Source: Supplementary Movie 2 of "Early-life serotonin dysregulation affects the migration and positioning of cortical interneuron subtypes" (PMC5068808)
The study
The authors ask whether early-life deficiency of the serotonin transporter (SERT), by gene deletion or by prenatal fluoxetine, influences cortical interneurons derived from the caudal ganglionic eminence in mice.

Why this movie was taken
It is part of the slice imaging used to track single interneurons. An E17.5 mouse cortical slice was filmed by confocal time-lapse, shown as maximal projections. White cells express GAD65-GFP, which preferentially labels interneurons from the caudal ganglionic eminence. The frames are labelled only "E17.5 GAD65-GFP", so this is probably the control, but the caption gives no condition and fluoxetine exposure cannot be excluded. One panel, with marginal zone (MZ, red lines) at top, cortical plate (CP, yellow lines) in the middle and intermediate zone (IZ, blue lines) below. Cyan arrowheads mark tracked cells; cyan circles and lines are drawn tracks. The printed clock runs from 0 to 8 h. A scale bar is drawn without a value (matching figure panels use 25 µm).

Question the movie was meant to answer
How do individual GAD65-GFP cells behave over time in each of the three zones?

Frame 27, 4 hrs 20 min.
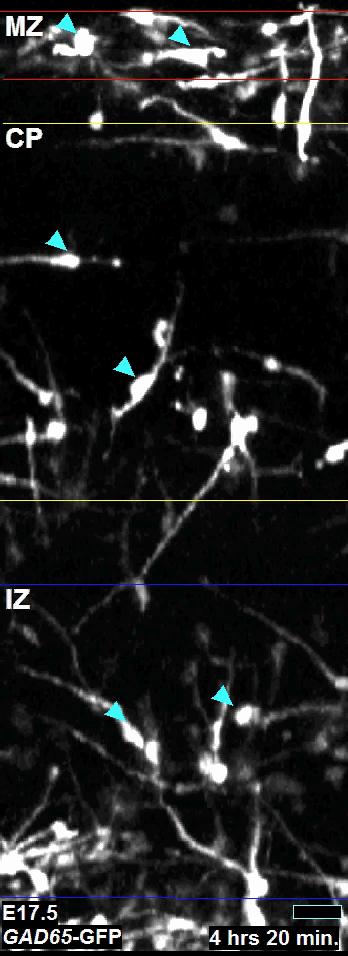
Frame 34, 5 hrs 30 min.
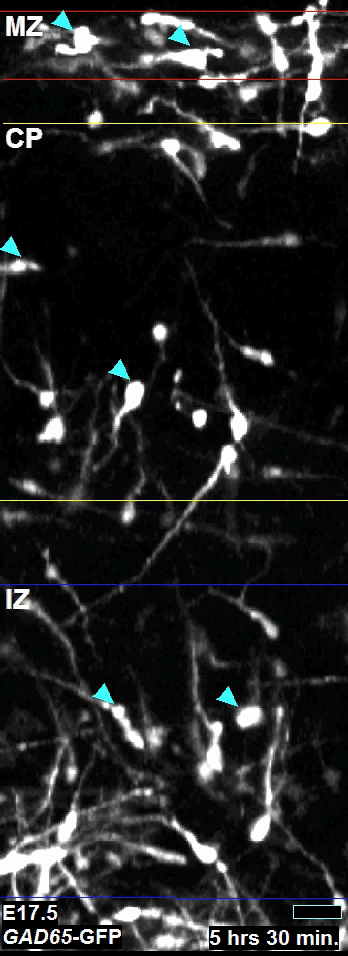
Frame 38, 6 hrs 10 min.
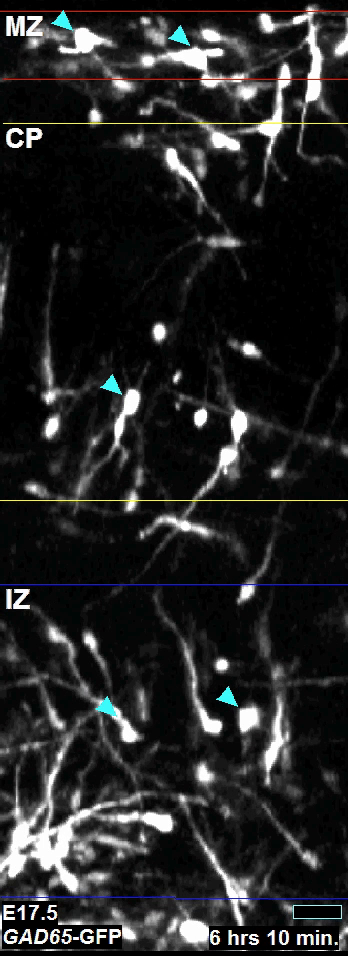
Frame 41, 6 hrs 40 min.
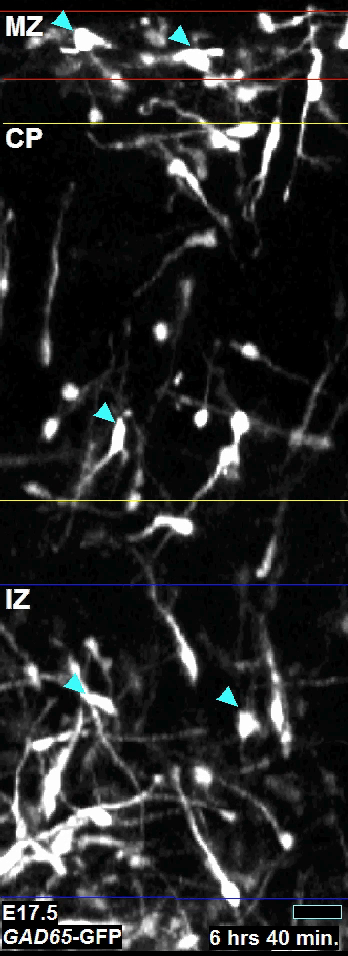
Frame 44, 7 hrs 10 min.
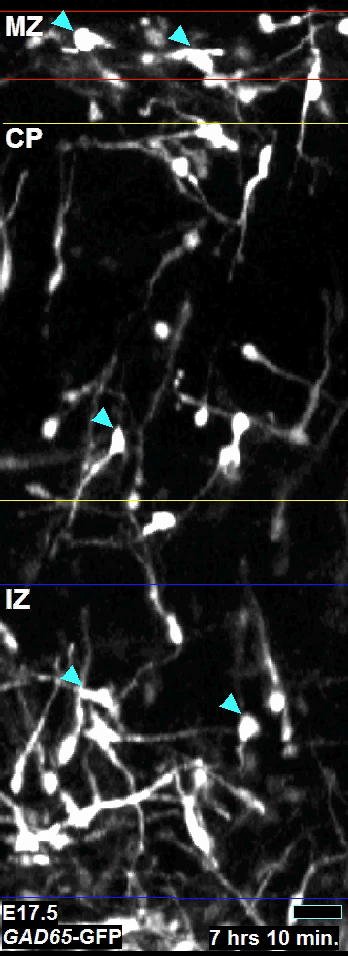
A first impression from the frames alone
Polarity reversal: a new front grows from the rear before the old front is lost. Seen: after moving obliquely pial-ward, the soma stalls. A thin process lengthens and forks from its rear from about 4:20, the pial-directed process disappears by about 5:20, and the soma follows the new process by 6:40. The drawn track goes out and back along nearly the same line. Inference: the cell carries two opposed fronts for up to an hour and then selects one, so reversal resembles branch choice across the soma. It could depend on the centrosome moving to the other side.

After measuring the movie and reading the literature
A migrating neuron reverses by reusing its tail
In one mouse brain slice, one young inhibitory neuron moved toward the brain surface and stopped; its trailing tail grew again while the old front was still there, the old front then disappeared, and the cell went back nearly the way it came.

One of one measured cell, in one slice, reverses; no clear independent second case was found in the three other movies, one of which shows the same slice. Two parts of the interpretation cannot be tested here: nothing labels the centrosome, and nothing shows that two fronts compete.

What is seen is this. The tracked neuron in the lower cortical plate travels about 37 um obliquely toward the pia between 2:00 and 3:20, stalls, slips back slowly, and makes its main return step between 6:30 and 6:50, ending near its start. A stationary neighbour does not go out and back, so drift does not explain it.

The order reported by the first reader broadly holds, with corrections. The rear process is not first formed at 4:20. A short tail is present by 2:20, when the background there is nearly empty, and its bent tip stays in place from 3:00 to 3:40 while the soma moves away, as a trailing process would. New outgrowth from that tip is seen from 4:00. The pial process is still long at 5:00, shorter at 5:10 and gone at threshold by 5:20, with a faint thread to about 5:40. The opposed processes thus coexist for about 80 minutes from the new outgrowth, and about three hours from the first tail.

Some measurements blur this order. The pial process dims from 3:20 to 3:50, before the outgrowth, although a bright cell is leaving the same spot. The soma slips back from 3:50. The new extension shortens and lengthens before it thickens. The return lies about 5 um beside the outward path. Part of the fork is another cell's process, though a true Y is seen at 5:40 to 6:10.

My best explanation, an inference, is conversion of the trailing process into the leading process. Recoil from a weakening pial process may contribute to the early slip; it explains less well the larger step an hour after that process is lost.

The source paper draws this track as a hairpin in Fig. 1c, labelled control, and scores speed and compartment switching; I found no account of process dynamics in the parts read. The principle is already in print: PMC10695954 describes new processes from the soma region being selected by the centrosome as the former leading process retracts, giving reversals, and PMC11412908 counts reversals in slices and co-culture. What is left is the tail origin and timing in one cell. The event is real but ordinary. A useful next test is a centrosome label in sparsely labelled slices, scoring many reversals.

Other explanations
(1) The rear process belongs to an underlying cell. For: neighbours' processes cross here after about 4:40 and one fork arm is another cell's. Against: the tail is joined to the soma from 2:20, when the background there is nearly empty. About 7%.
(2) Weakening of the pial process comes first and the soma recoils. For: early dimming of that process and slip back from 3:50, soma rounding at 5:20-5:30. Against: the dimming is confounded by a passing cell, the process is still at least 77 px long at 5:00, and most of the return comes an hour after its loss along a thickened rear process. As a contributor about 30-40%; as the whole account about 10%.
(3) Drift or slice deformation: a stationary neighbour does not show it. Under 2%.
(4) Stress or photodamage prompts the reversal: not testable; some neighbouring cells keep migrating.

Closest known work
Nearest: PMC10695954 (opened, keyword passages). It states for migrating cortical interneurons that new branches can form from the soma/swelling compartment, 'allowing the centrosome to select a new leading process in which the nucleus migrates, while the former leading process retracts', including polarity reversals. Same: the principle and order, including the centrosome idea. Differs: in vitro cells with cilium manipulation in the passages read; here one GAD65-GFP cell in an E17.5 slice, with the new front arising from an existing tail. Left as new: only the tail origin and the timing, in one cell.
PMC11412908 (opened, passages): polarity reversals of MGE cells counted in co-culture and slices; short ones frequent in controls. No timing of two coexisting processes in passages read.
PMC7642122 (opened, passages): leading process branching and centrosomes entering the trailing process under JNK inhibition.
PMC3236753 (opened, search words unmatched): multidirectional interneuron migration in neonatal marginal zone.
PMC4263148, PMC9774038: seen in search only, not opened.

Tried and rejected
Automatic rear-process lengths after about 6:20 merge with neighbours and were not used. Arrow-tip tracking failed for frames 20-36 (search box), so the soma was tracked by distance transform. The first scale fit stopped at the edge of its range and was repeated. A possible second reversal in Movie 1 was rejected because two bright cells overlap. Movies 3 and 4 gave no clear second case by eye. A rate of reversal, a centrosome test and a competition test were not possible here.

